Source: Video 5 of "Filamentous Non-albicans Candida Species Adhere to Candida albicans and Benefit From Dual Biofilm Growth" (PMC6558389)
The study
The authors grow Candida albicans and other Candida species, alone or in pairs, in a flow chamber that models saliva flow in the mouth, and follow cell attachment, detachment and biofilm growth by live imaging.

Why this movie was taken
It is the dual-species time-lapse of C. albicans with C. tropicalis. The C. albicans strain (CAF2-dTomato) makes a red fluorescent protein; C. tropicalis is unlabelled. Fluorescence and dark-field images are merged: C. albicans appears red, and non-fluorescent cells appear as white outlines of the cell wall. Both species (1 × 10^5 cells/ml each) were seeded under flow for 1 h, then fresh cell-free Spider medium, which promotes filament growth, was circulated at 37°C (3.3 ml/min, 0.8 dynes/cm²). Images were taken every 30 min; the printed clock runs from 0.00 to 12.00 h. The yellow bar has no printed value; it is 50 µm in the matching figure, but this is not confirmed for the movie.

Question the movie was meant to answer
How do the two species attach, grow, change shape and associate with each other over time when grown together under flow?

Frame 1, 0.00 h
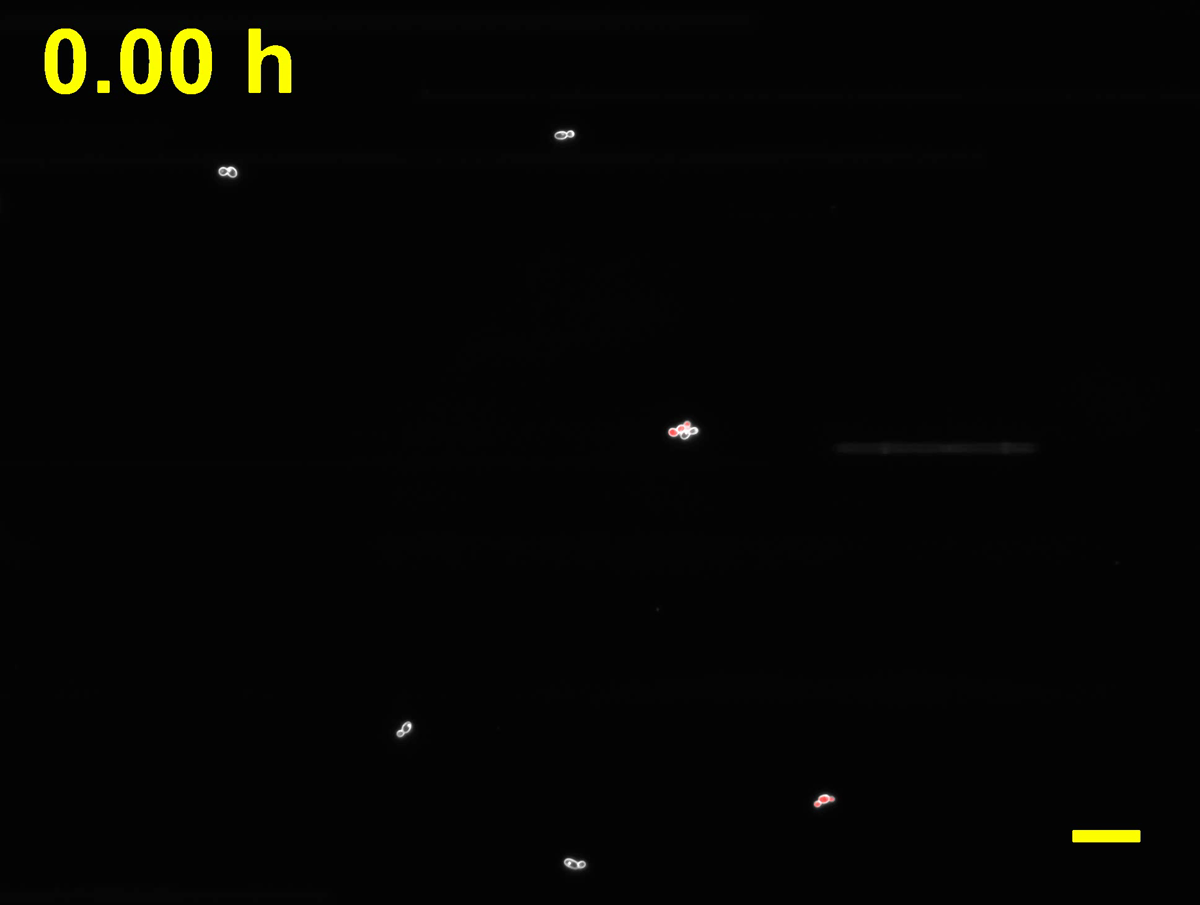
Two diploid yeasts are starting to colonise the same surface under saliva-like shear, and both are still in the budding-yeast form. *C. albicans*, which carries dTomato, and unlabelled *C. tropicalis* hold on through cell-wall mannoproteins; in *C. albicans* these include the Als and Hwp1 adhesins, several of them made mainly by hyphae. At 37°C in Spider medium, *C. albicans* normally switches from budding to filaments through the cAMP–PKA/Efg1 pathway. Hyphae then anchor the biofilm, give other cells a scaffold and can release yeast daughters. *C. tropicalis* can also filament, though how readily depends on strain and medium.

The clock probably starts with the seeding hour rather than after it, because only six small founders are in view, widely spaced. Four are unlabelled pairs, probably *C. tropicalis* mother cells with buds. One founder carries dTomato, and one small cluster holds dTomato-positive and unlabelled cells together, so contact between species already exists; whether they bound in suspension or on the surface cannot be told. No founder shows a germ tube. The straight streaks along the flow are probably unattached cells carried past during the exposure, so further arrivals are likely.

The experiment now asks which species filaments, which divides and stays, and whether *C. tropicalis* uses *C. albicans* filaments as a foothold.

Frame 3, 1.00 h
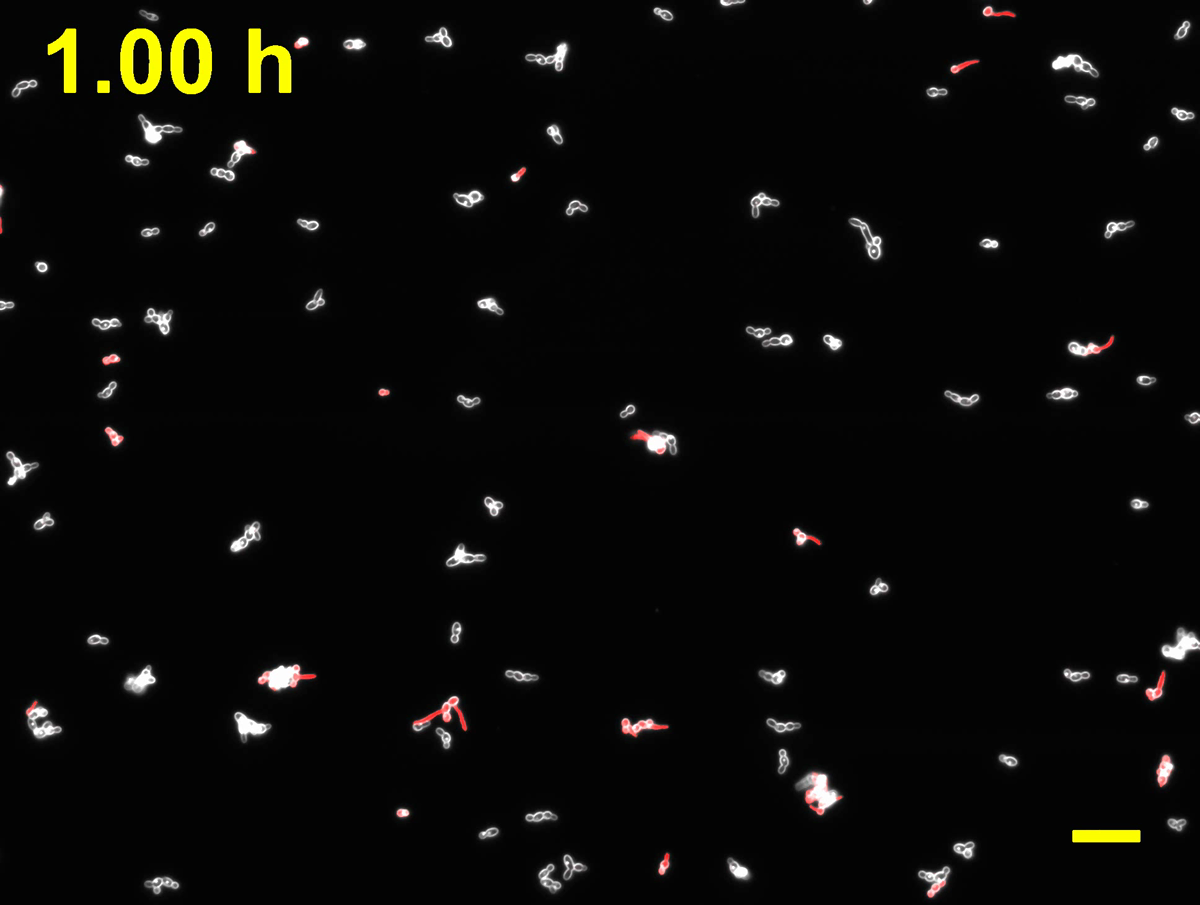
Both species are being caught from the seeding flow, and *C. tropicalis* arrives faster. Six founders became about 90 cells and small groups within an hour, far too many for division, so most must have come from the suspension. Unlabelled groups, presumably *C. tropicalis*, outnumber dTomato-positive ones more than threefold despite equal inocula. Capture, not retention, explains this: between 0.5 and 1 h about 40 unlabelled groups arrive against about six with dTomato, whereas every dTomato-positive group holds its place and roughly a third of the unlabelled ones do not.

The species now diverge in shape. Many *C. albicans* have germ tubes, already short at 0.5 h and clearly longer by 1 h, consistent with polarised tip growth under the hyphal programme; a few remain yeast. Most *C. tropicalis* bud into short chains of oval or elongated cells that stay joined, without comparable tubes.

Contact arises in two ways. The isolated *C. albicans* founder and another *C. albicans* group each became mixed clumps by gaining unlabelled cells, probably through co-adhesion under flow. Elsewhere, a lengthening germ tube reached a resident *C. tropicalis* cell. Thus *C. albicans* can serve as a foothold, although most *C. tropicalis* groups sit apart from it.

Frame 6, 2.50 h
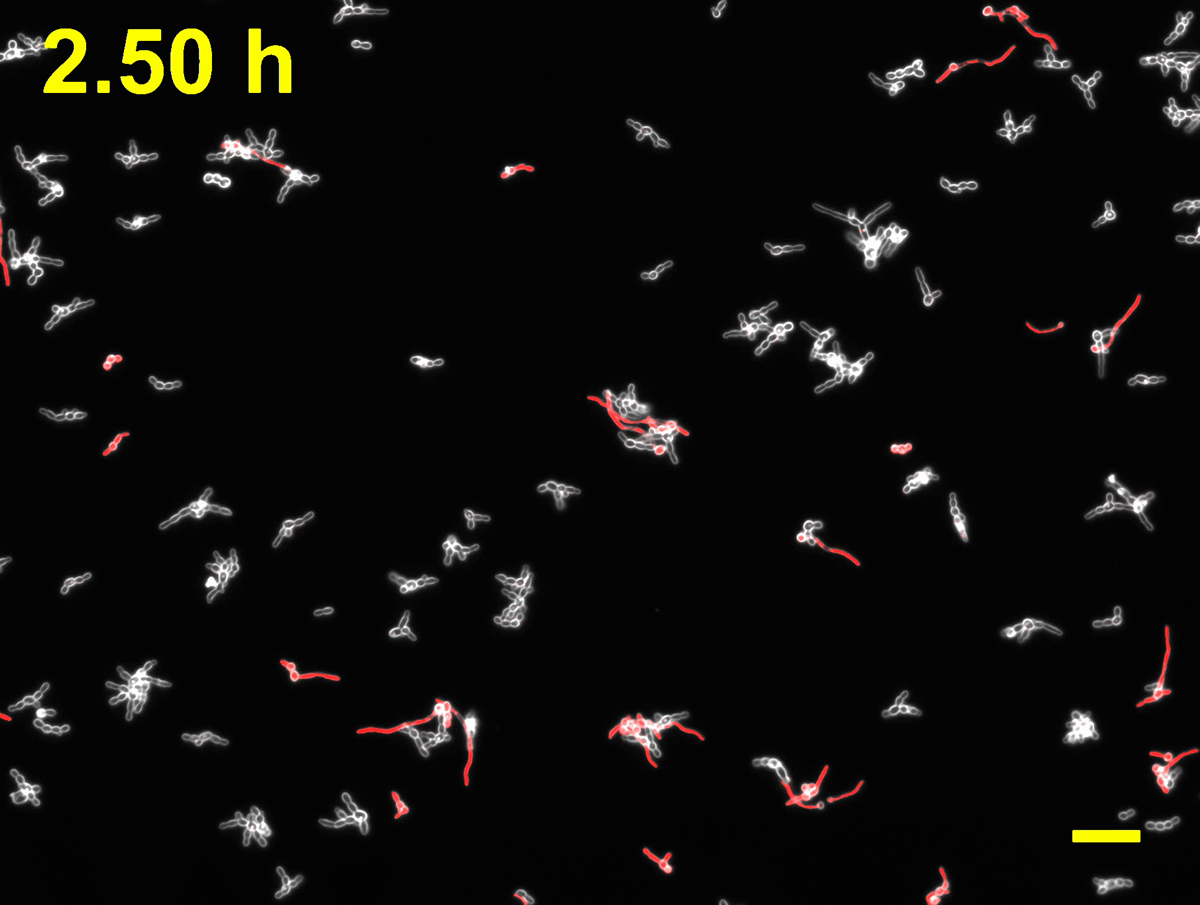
The two species now differ sharply in how firmly they hold on. Most *C. albicans* germlings keep their positions while their tubes lengthen, roughly doubling in the two-armed group, as expected if hyphal adhesins such as Als3 and Hwp1 are anchoring them. Nearly nine in ten unlabelled, presumed *C. tropicalis* groups stay put from 1.0 to 1.5 h, when few new ones arrive and seeding has evidently ended. By 2.0 h only about a third are still in place and many others sit in new positions, with a similar exchange by 2.5 h. Loss this sudden looks like an episode, perhaps a brief flow disturbance that hyphal cells withstand, but its trigger is not shown. Several newcomers already have many cells, so they probably detached upstream and resettled here: the medium is now cell-free, and in a closely similar flow cell detached cells are filtered from the return flow and new colonies form from cells released upstream (PMC5715965).

Partnership is equally reversible. Two mixed clumps lost their unlabelled mass by 2.0 h, leaving *C. albicans* behind, while other *C. albicans* groups gained *C. tropicalis*, including a clump lodged on one arm of the two-armed group. *C. tropicalis* also elongates into branched, constricted chains, probably pseudohyphae, so its shape is no longer simply yeast-like.

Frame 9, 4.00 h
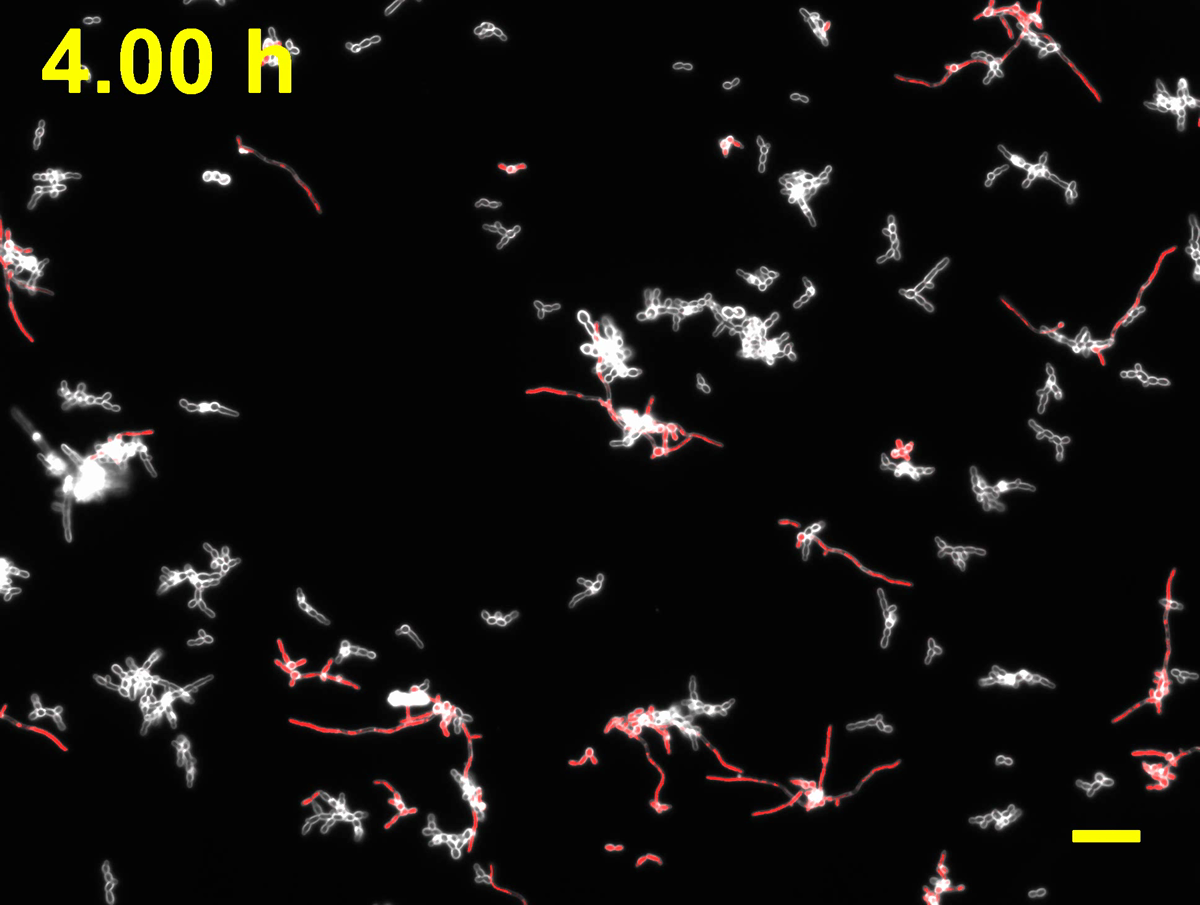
*C. albicans* is becoming the durable framework while *C. tropicalis* turns over upon it. Anchored hyphae extend steadily: the upper-left filament loses its unlabelled partners by 3.0 h, stays put and lengthens by about half by 4.0 h. Other germlings branch, and two groups near the lower centre now nearly meet through their hyphae. dTomato breaks into bright and dim stretches along older hyphae, probably because vacuoles fill subapical compartments as cytoplasm moves with the tip.

Unlabelled, presumed *C. tropicalis* keeps arriving and leaving. One *C. albicans* filament on the right is bare at 3.5 h, then carries new cells at 4.0 h, including a clump that spans the gap to a separate filament beside it. On the central hyphae a large clump lands by 3.5 h, too fast for division alone; by 4.0 h what looks like the same clump sits nearly 40 µm nearer the tip of its hypha, so it is held only loosely. A big unlabelled aggregate enlarges until 3.5 h, then is gone. Drag on its size may have helped, but small groups leave too: only about three in ten unlabelled groups keep their place from 3.5 to 4.0 h. Hyphae therefore offer *C. tropicalis* capture sites without guaranteeing retention. Anchorage varies in *C. albicans* too: some short cells disappear, while one yeast-like group stays and buds.

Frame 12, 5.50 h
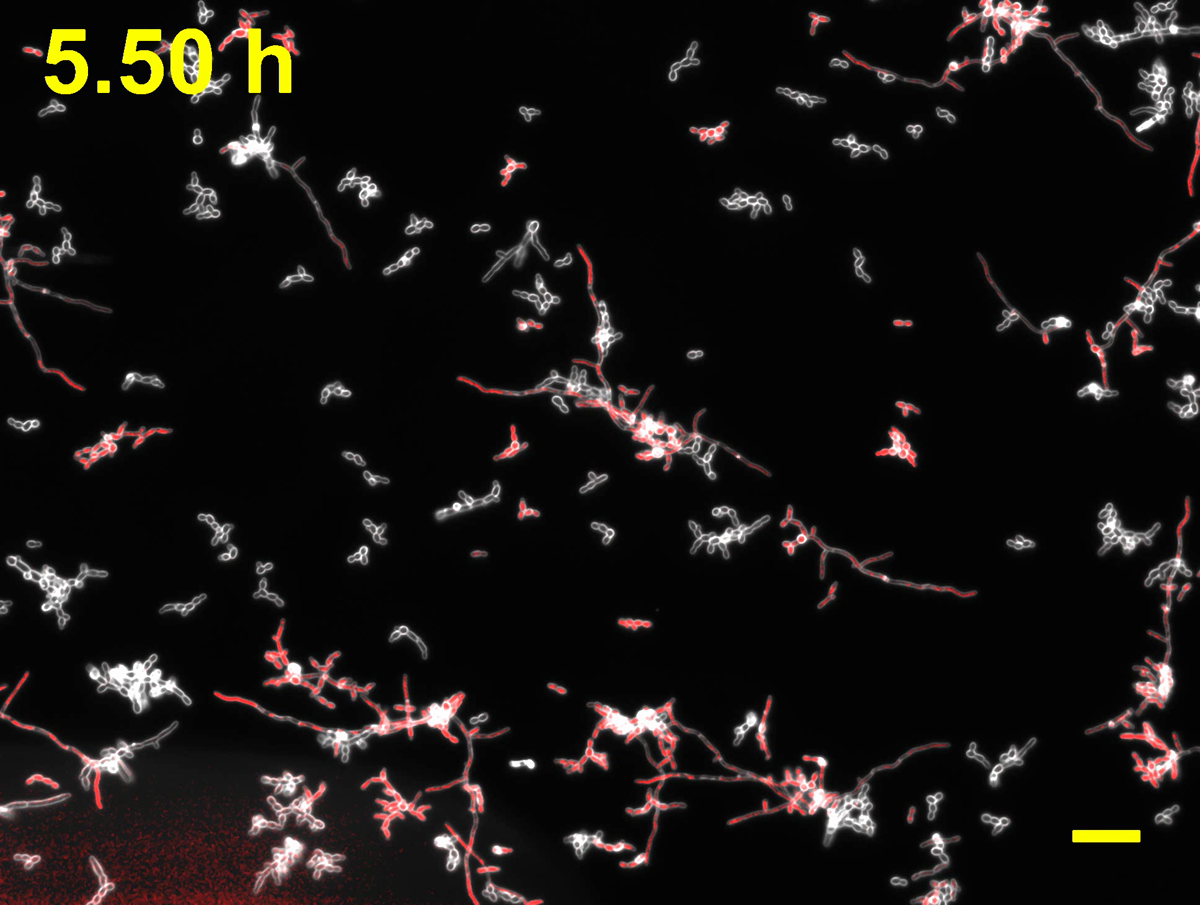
*C. albicans* is shifting from simple hyphal extension to branching, and the scaffold is becoming a network. Side branches and short cells, probably lateral buds, appear along older hyphae by 5.0 h, and the two lower-centre groups join through their hyphae. Tips stay bright with dTomato while older stretches dim further, consistent with vacuolated compartments that later re-enter the cycle and branch. The grainy signal in the lower-left corner is background, not *C. albicans*.

Unlabelled, presumed *C. tropicalis* still turns over, most heavily from 4.5 to 5.0 h, when few groups keep their place. The clump on the upper central hypha is gone by 4.5 h, leaving that hypha intact and longer; it carries new cells by 5.0 h. The upper-left filament gains a large clump by 5.0 h and still holds it at 5.5 h. Loss of cells between the two arms on the right leaves them apart but unbroken; they were already separate filaments at 3.5 h, so *C. tropicalis* had only bridged them.

Small dTomato-positive groups also appear on open surface, possibly yeast released by hyphae, here or upstream, and resettled.

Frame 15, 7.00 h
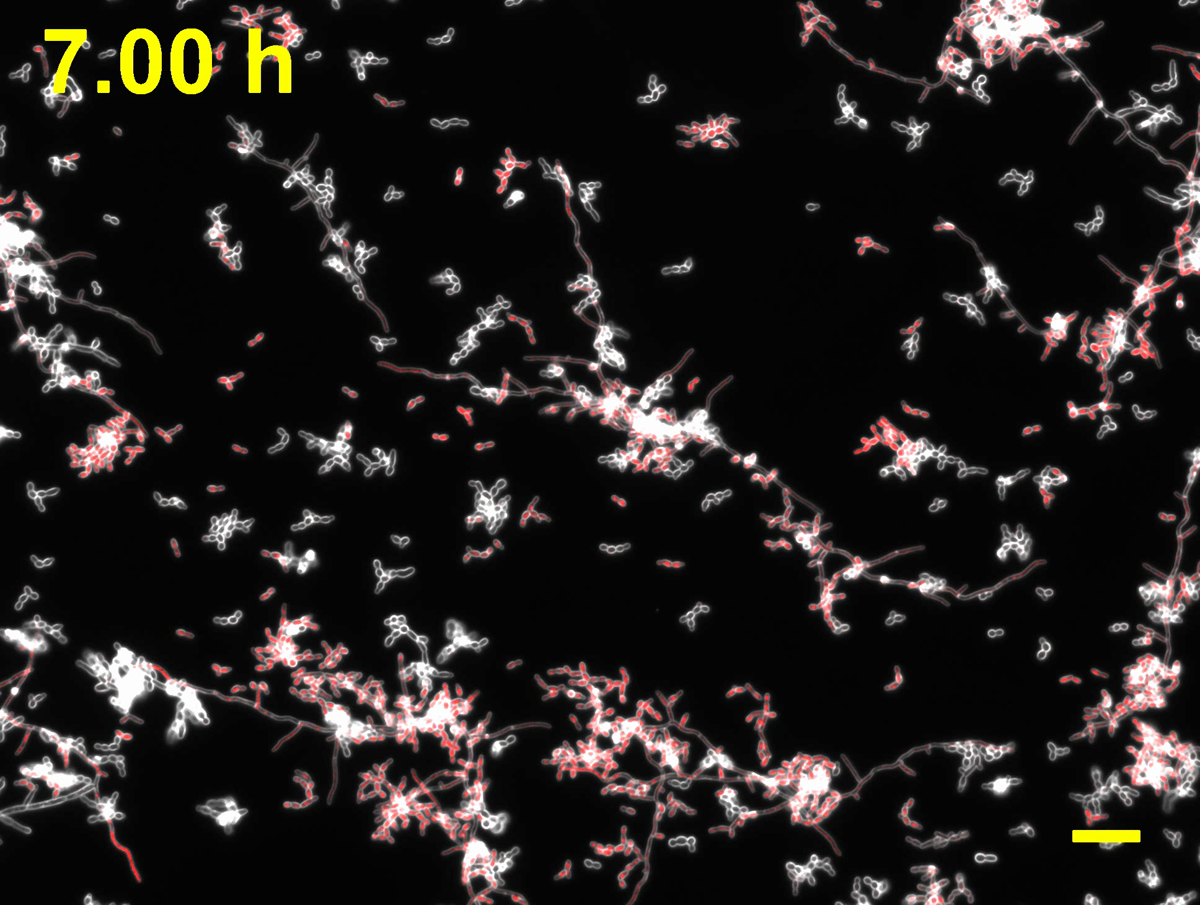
*C. albicans* is now making more cells as well as longer hyphae. Short dTomato-positive cells crowd the older hyphae in the lower groups, consistent with lateral yeast budding from compartments that have re-entered the cycle. Small dTomato-positive cells on open surface increase mainly between 6.5 and 7.0 h, when about 20 new groups appear against two in the half hour before. Most unlabelled groups are exchanged in that same interval, so both species probably arrive as cells released upstream; yeast shed from hyphae is known at 37°C in a similar flow cell (PMC5715965), although the parents cannot be identified here.

Tip growth also builds contacts. The central network joins the lone branched germling by 6.5 h, and a left-hand hypha reaches a compact *C. albicans* colony. Another hypha grows into a resident unlabelled aggregate by 6.0 h; that aggregate stays, and more cells lodge beside it. Near the lower left, unlabelled filaments with long, nearly parallel sides also extend, so some *C. tropicalis* probably forms hyphae. Mixed association therefore arises by hyphal encounter as well as capture from flow.

Retention remains uneven: the upper-left filament sheds most of its large clump after 6.5 h but holds scattered presumed *C. tropicalis* and keeps lengthening. Where stacked cells saturate the image, species proportions are unreadable.

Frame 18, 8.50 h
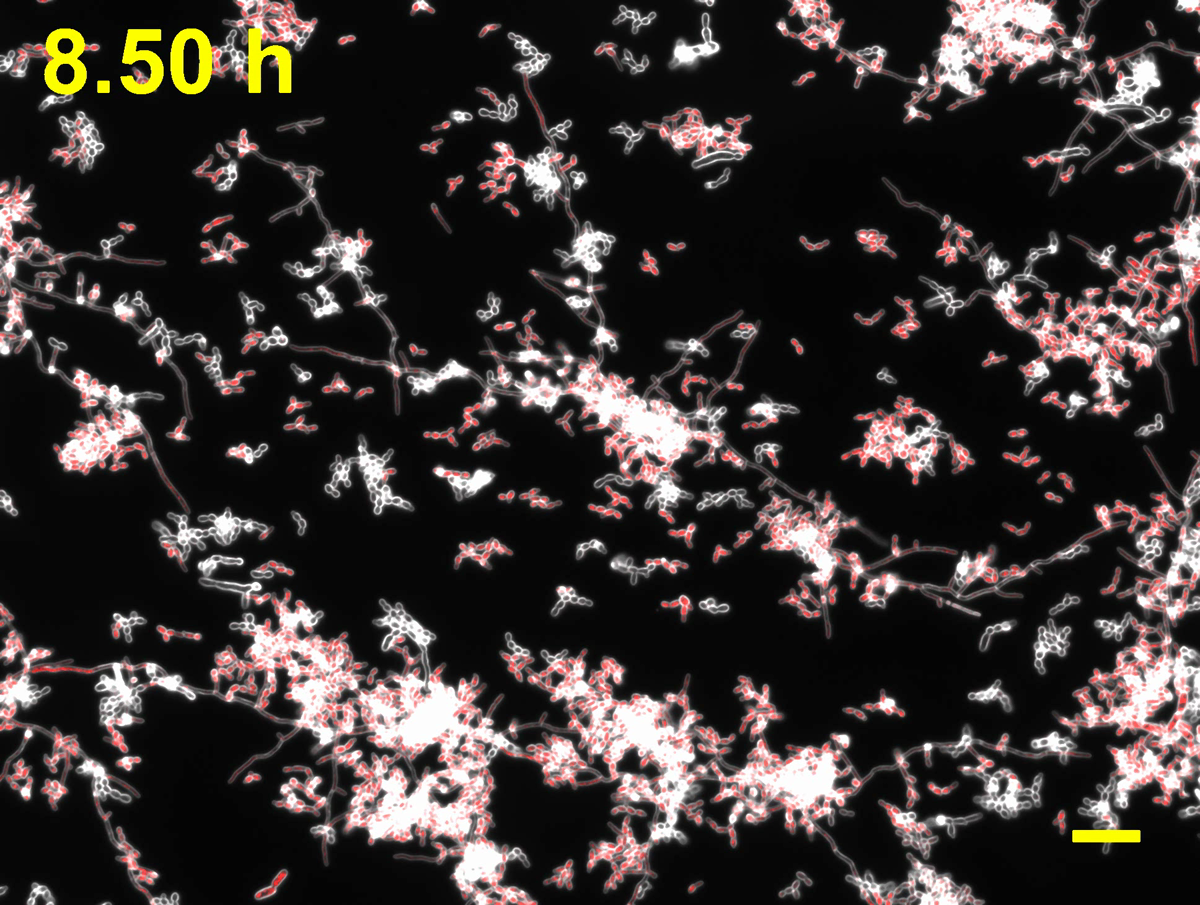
*C. albicans* is now thickening its scaffold faster than it widens it. Lateral yeast and short side branches fill the gaps between hyphae, merging the lower groups into an almost continuous belt and joining two right-hand groups by 8.0 h. The dense centres saturate most by 8.5 h, probably because cells are stacking, though any exposure change would add to this.

Long hyphae still link colonies. The upper-left filament meets the central network by 8.0 h, then passes it. On the left, a hypha advances nearly one bar length between 7.5 and 8.5 h and reaches an unlabelled aggregate already resident there.

Presumed *C. tropicalis* still turns over: the mass on the left end of the lower hypha is largely gone by 7.5 h, leaving a dTomato-bright *C. albicans* hypha that keeps growing. Fewer than half of the isolated unlabelled groups keep their place in either half hour from 7.0 to 8.0 h. From 8.0 to 8.5 h about nine in ten do, as do nearly all dTomato-positive cells. Similar quiet spells came at 1.0–1.5 h, before any network existed, and at 6.0–6.5 h, so this one is more likely a pause between detachment episodes than proof that the network has improved retention.

